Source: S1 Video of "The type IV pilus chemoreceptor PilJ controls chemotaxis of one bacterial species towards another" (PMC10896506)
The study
The authors ask whether the bacterium Pseudomonas aeruginosa uses the Pil-Chp chemosensory system, including its putative receptor PilJ, to control type IV pilus-based (twitching) movement on a surface in response to peptides secreted by Staphylococcus aureus. They film wild type and mutants, alone or with S. aureus, and track single cells.

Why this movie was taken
It is the wild-type control in monoculture, with no S. aureus, for comparison with coculture and with mutants. The strain is probably PA14 (the caption says only wild type). Cells lie between a glass coverslip and an agarose pad of M8T medium. Single-panel phase contrast, 100x oil objective; cells appear dark and there is no fluorescent marker. The printed clock runs from 1.5 hr + 1:30:00 to 1.5 hr + 4:55:37, i.e. about 3 to 6.4 h after inoculation. Images were acquired every 1 s; the caption says every 40th is shown, but the clock and 172 frames suggest about 72 s per frame. Scale bar 10 µm.

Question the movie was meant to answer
How do wild-type cells behave on a surface over time, individually and as a group, when no other species is present?

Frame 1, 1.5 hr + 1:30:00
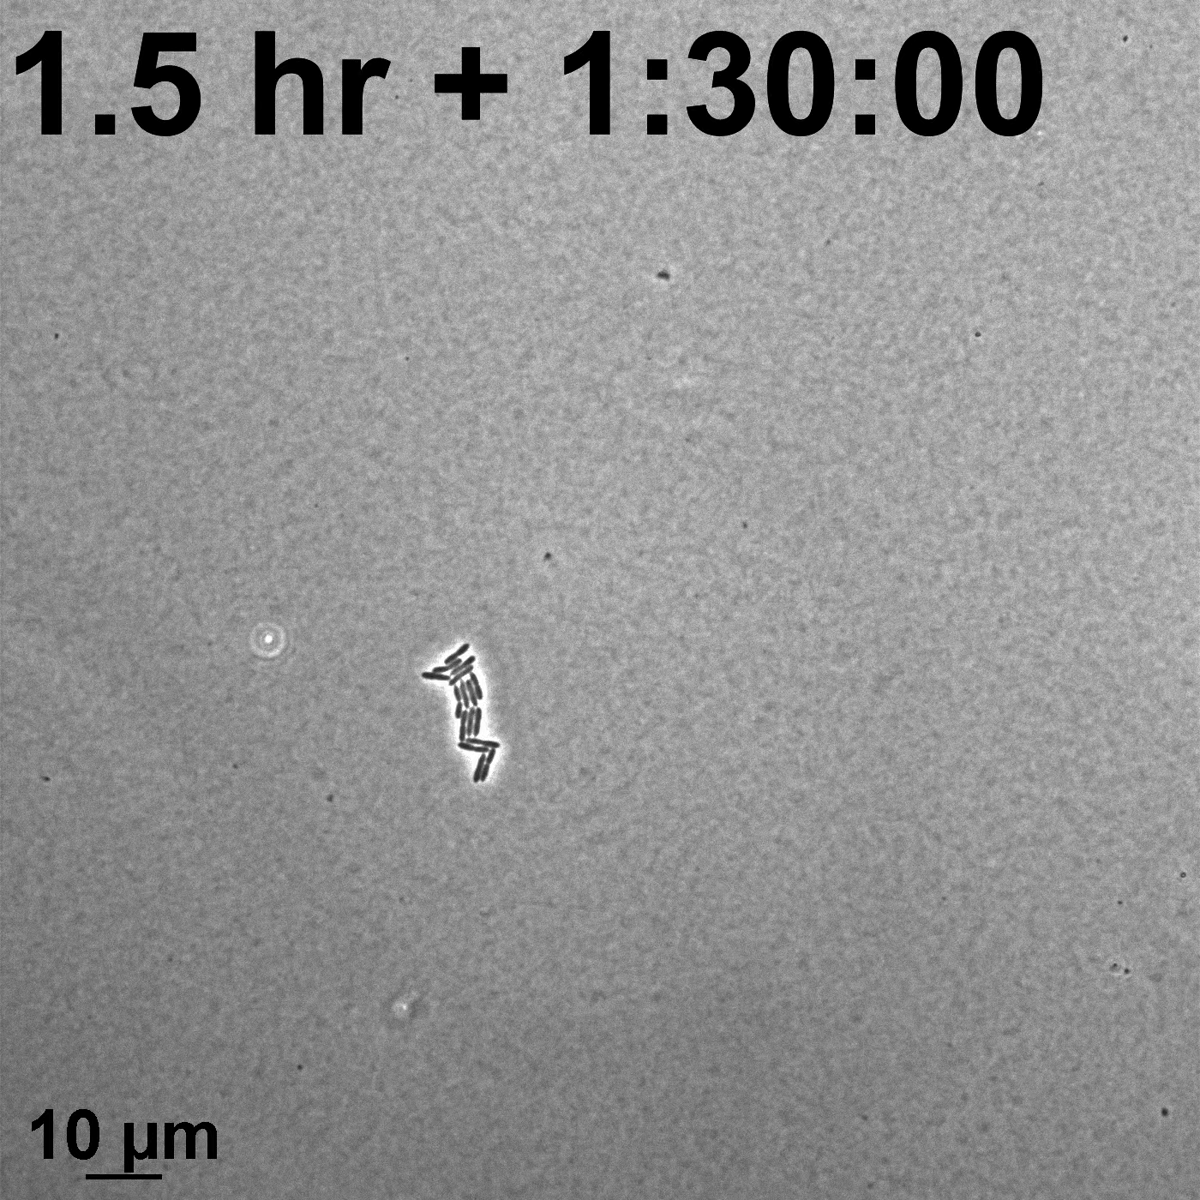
Pseudomonas aeruginosa is a rod that crawls over surfaces with type IV pili: motors at the cell pole extend a pilus, its tip sticks, and retraction drags the cell forward. The Pil-Chp system, with PilJ as its putative receptor, is known from other work to tune pilus assembly and cAMP signalling, and to bias which pole is active. The study asks whether it also steers cells toward peptides secreted by S. aureus. Here that partner is absent, so this movie should show what growth, contact and self-made signals do on their own.

About 3 h after inoculation, the population in view is one microcolony of roughly 20 rods, probably the clonal offspring of one or a few founders after four or so divisions. Sisters lie side by side in short ranks, and the ranks join at angles into a chain nearly 20 µm long. Daughters that elongate end to end, buckle and slide past each other under the pad would produce this pattern, and adhesion may help hold them together. No cell lies apart from the group, so dispersal by twitching has not left a trace here. A single frame cannot show whether pili are active, only that the progeny have stayed together so far.

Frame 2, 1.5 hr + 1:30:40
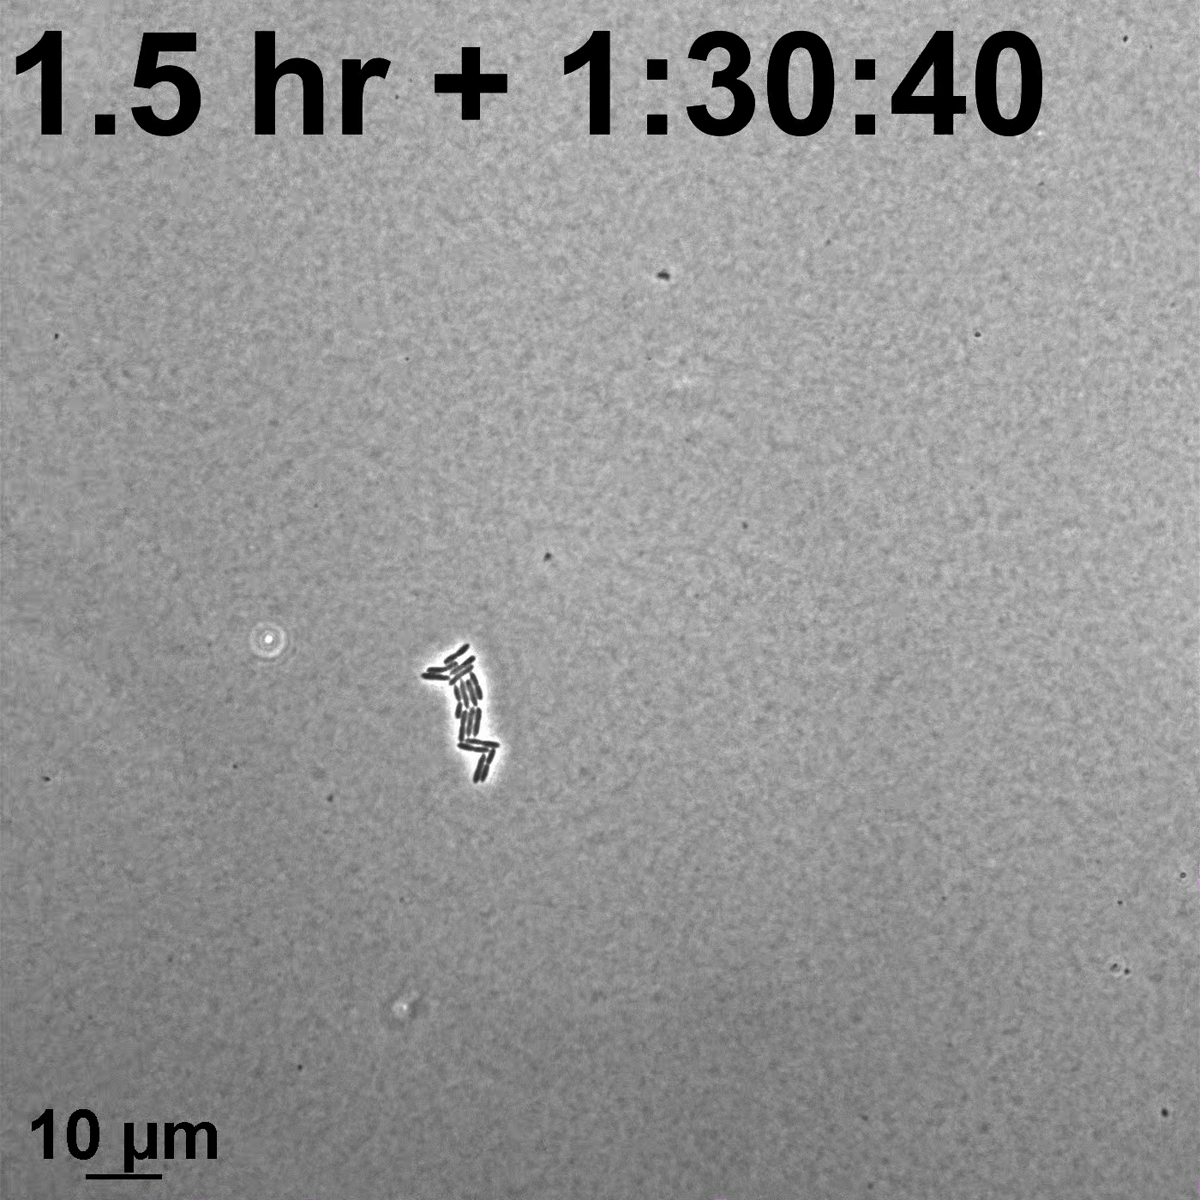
The microcolony stays together over these 40 s, and almost every rod keeps its place and its angle to its neighbours. The likely exception is at the branched end, where one rod seems to have slid outward along the cell beside it, by less than a cell length, so that the pair now lies more nearly parallel.

Growth alone probably cannot explain that shift. If these cells double in roughly 30 to 60 min, each would lengthen by only about 1 to 2% in this time, too little to see here. A brief pilus retraction is a plausible cause, but release of strain built up between growing, adhering sisters would look the same.

Twitching *P. aeruginosa* elsewhere can cover several micrometres in under a minute, so the stillness of the other rods argues against sustained travel. It does not show that they lack pili, since opposing pulls or adhesion could hold them in place.

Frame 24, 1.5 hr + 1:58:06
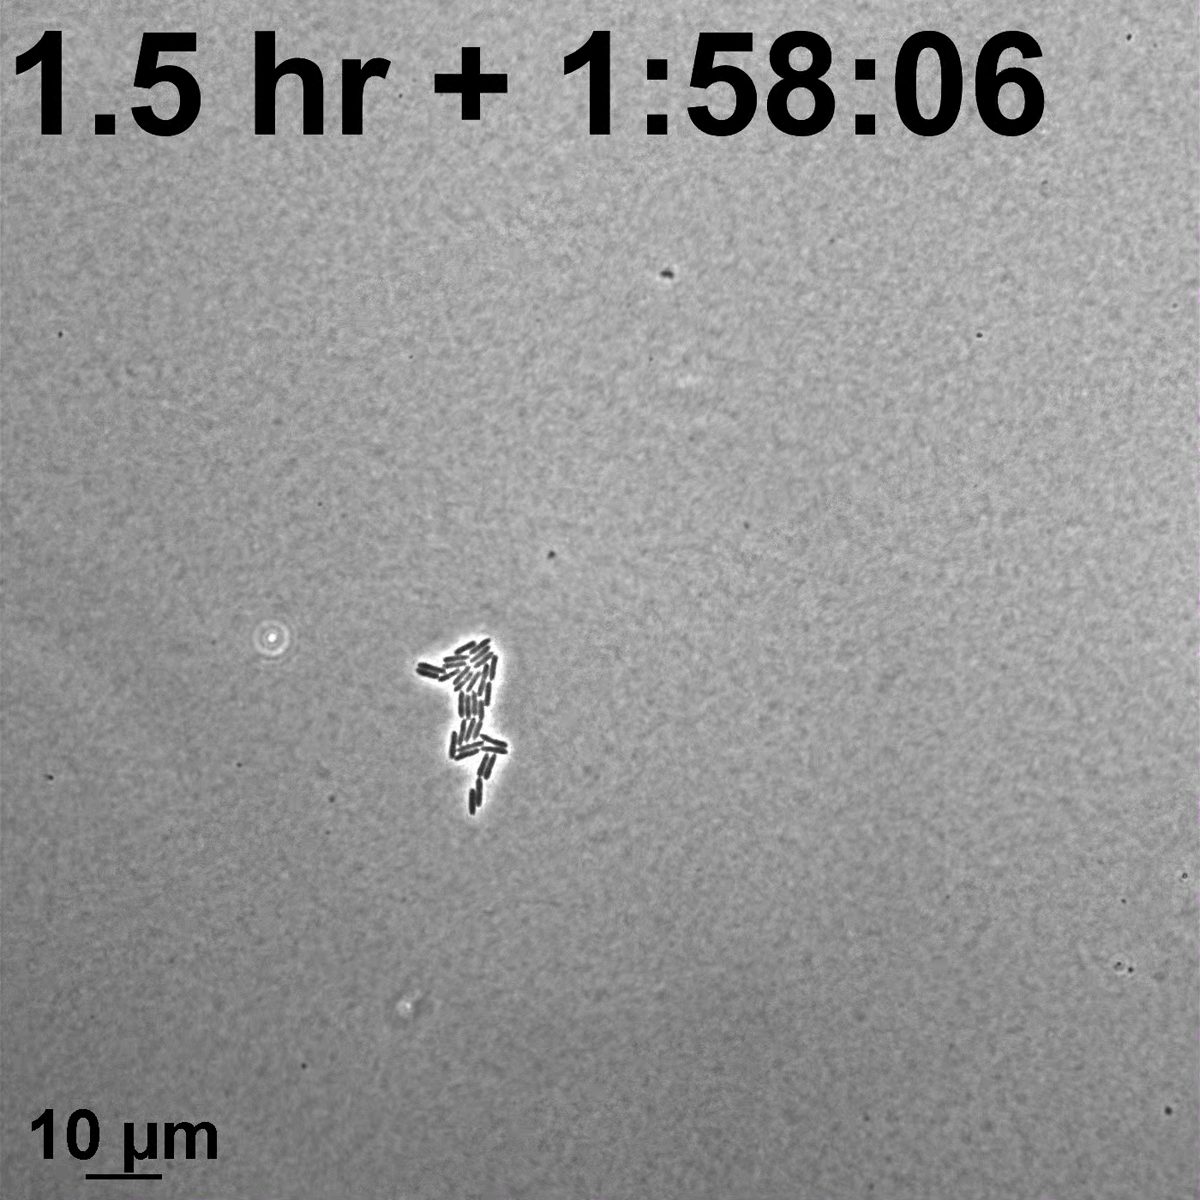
The microcolony is now growing by elongation and division, and its progeny still stay with the group. Over about 27 min it goes from roughly 20 to about 30 rods, a pace that fits the doubling time of under an hour assumed earlier. The added cells fill in the branched end, where short ranks of parallel rods now form a broader patch, and they thicken the bend near the other end.

The colony also lengthens, from about 18 to 23 µm. At its narrow tip, rods that lay side by side give way to a staggered, nearly end-to-end file, and about half of that advance comes in the last 7 min. Growth pressure along the file could push the tip cells out, but the late quickening leaves room for sliding by pilus retraction.

No rod leaves or crosses open surface. Without a partner species, the cells so far expand mainly as a cohesive group, probably held by adhesion between sisters.

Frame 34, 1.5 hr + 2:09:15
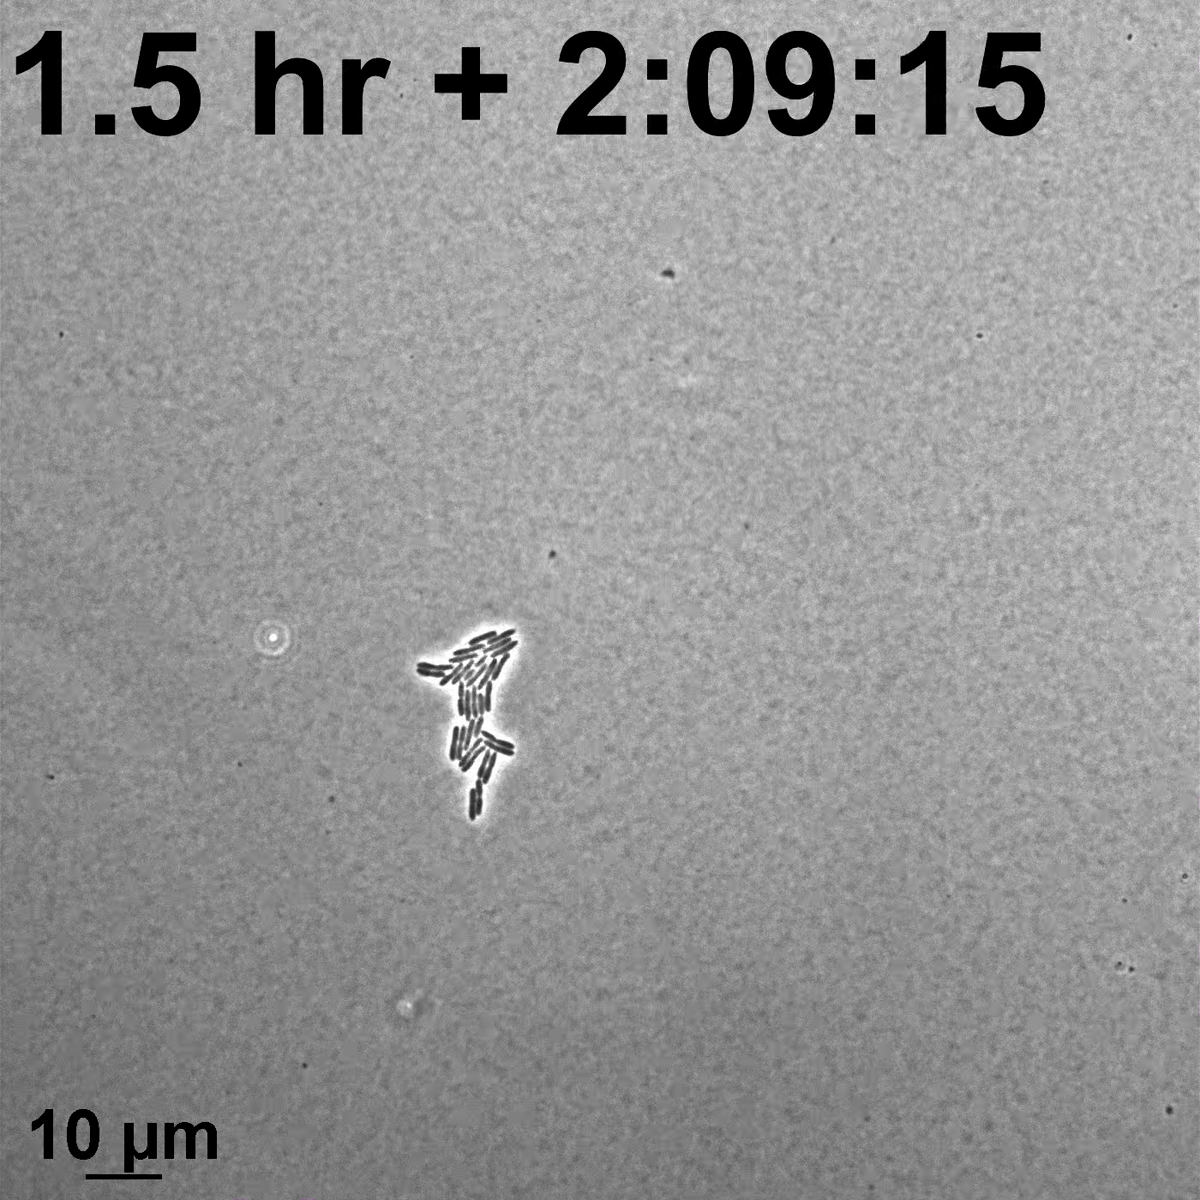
Some rods in the microcolony now slide along their sisters in sudden steps, the clearest sign so far of movement beyond growth. At the broad end, rods that already lay roughly parallel push out past the edge by about 2 µm, less than a cell length, within the 42 s before 2:07:08. They stay out and still touch the patch at 2:09:15. Before that step, the same edge had crept out by only about 1 µm over 8 min.

Growth across the whole patch should add only a few tenths of a micrometre in 42 s. Pilus retraction at the outward poles is therefore a good candidate, although sudden release of growth-built strain could also eject aligned rods. Pili are not visible here, so the movie cannot decide.

At the narrow tip, net advance is under 1 µm, but one rod slips about 0.7 µm outward along its sister by 2:05:02, parting briefly from the rods behind, and is back in contact by 2:06:26. Elongation does not pull a rod back, so a short tug by pili or elastic give in the contacts is likelier. At the bend, rods pivot into a more upright rank. No rod leaves the group, so any pulling is still too brief or too weak to overcome contact with sisters.

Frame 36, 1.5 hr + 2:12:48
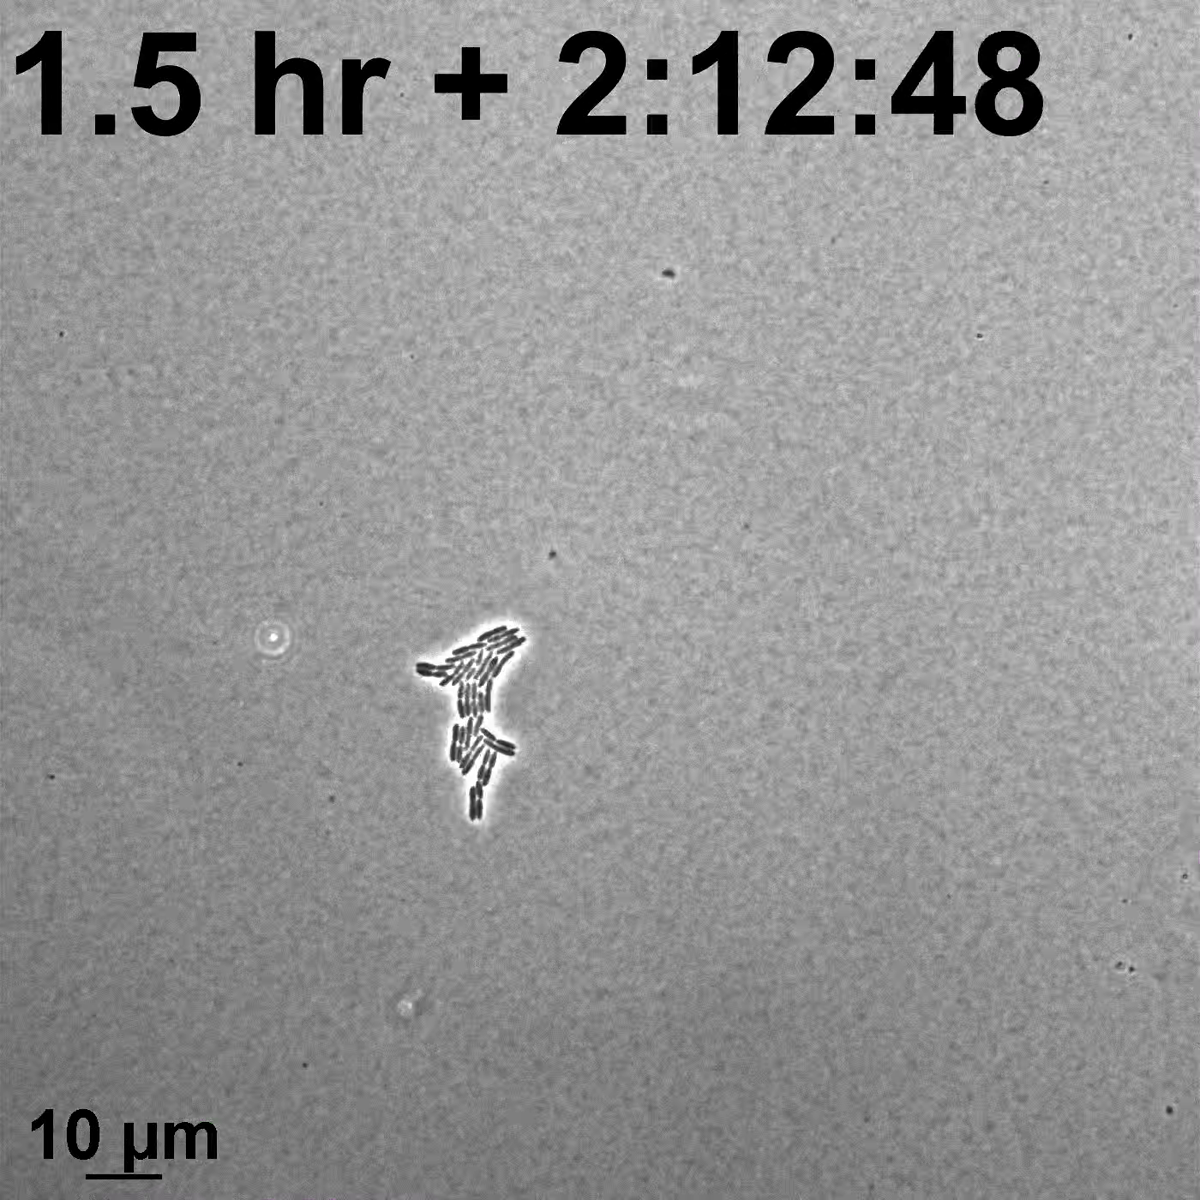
The outer rods of the broad end keep easing outward, but more gently than in the earlier 2 µm step. Over these 3.5 min, the outermost parallel rods at the far corner advance along their long axes by about 1 µm in total. Some of that is already visible after 42 s, and they remain in contact with the patch.

The 20 to 30 rod increase seen earlier implies a doubling time near 45 min, so cells should lengthen by roughly 5% in this interval. Summed along the aligned rods, that would push the edge out by perhaps half a micrometre. Growth pressure could therefore supply much of the advance, with sliding between sisters or weak pilus pulling adding the rest.

The earlier gain is not reversed, so those rods were not simply tugged out and back. The middle ranks, side branches and narrow tip hardly change, and no cell detaches: rearrangement remains local within a cohesive, growing colony.

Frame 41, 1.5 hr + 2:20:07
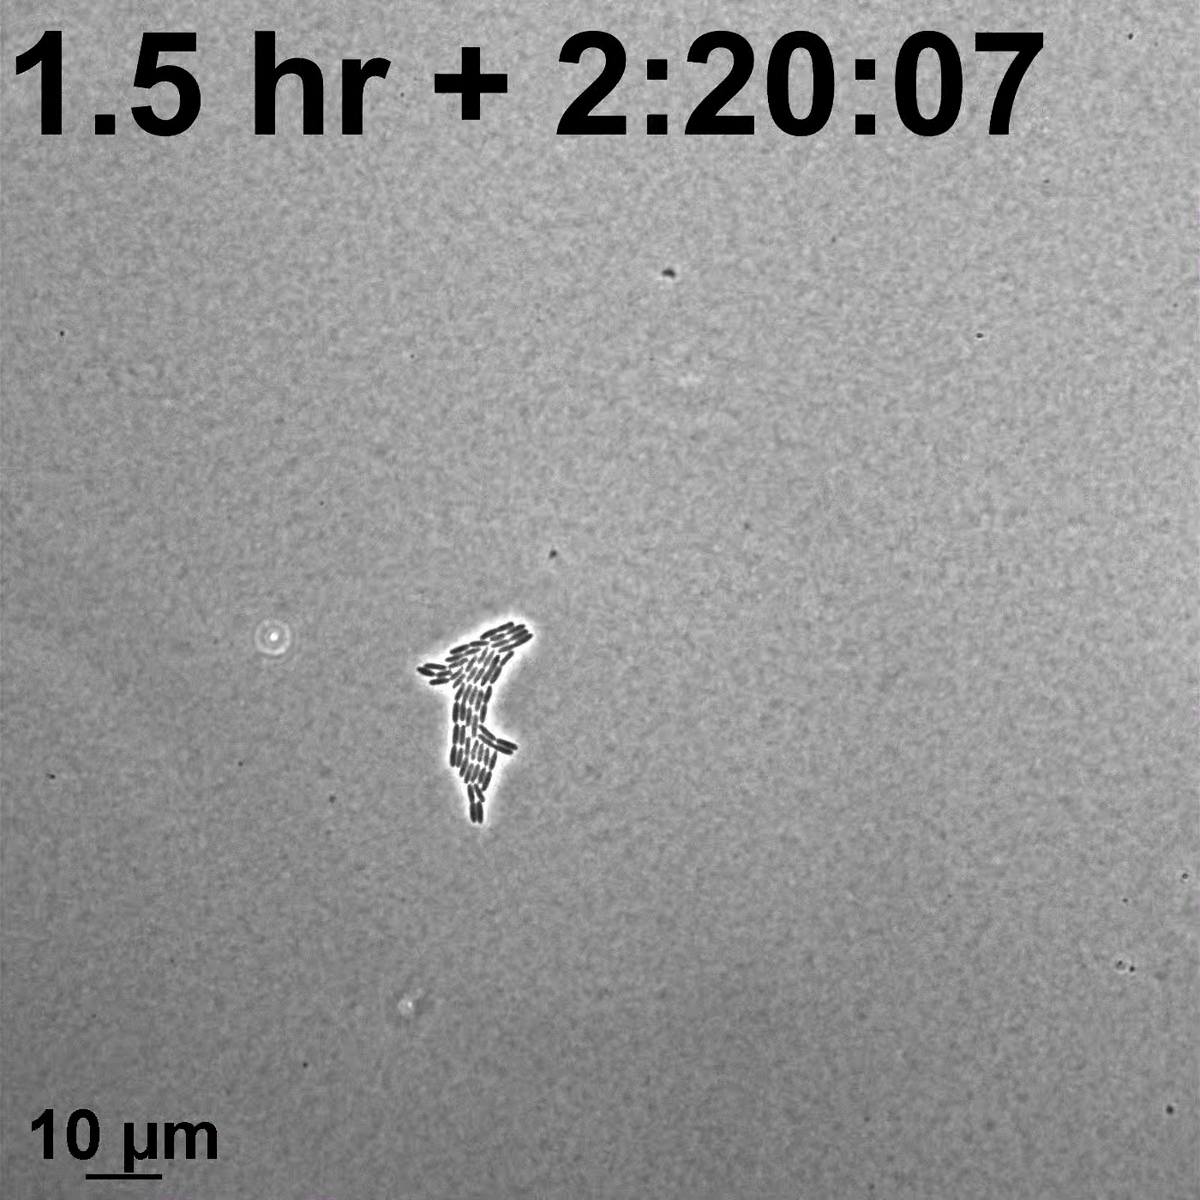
The microcolony is packing its growing rods into closer order instead of spreading them outward. Below the middle ranks, rods that had met at angles around open gaps pivot into parallel files. The joint to the ranks above closes within the first 1.5 min, the region toward the narrow tip is mostly aligned by 2:17:09, and the order then holds.

At the 45 min doubling time estimated earlier, cell mass should rise by about 12% in these 7 min, yet the colony lengthens by only about 3%, to near 27 µm. Much of the new length has therefore probably gone into filling gaps. Elongating rods squeezed together under the pad would align this way, helped by adhesion, while short pilus pulls between neighbours could speed the pivoting.

Reordering is not uniform: around 2:19, rods in the side branch at the broad end splay apart at their free poles, too abruptly for elongation alone. They stay attached at the base, and no cell disperses.

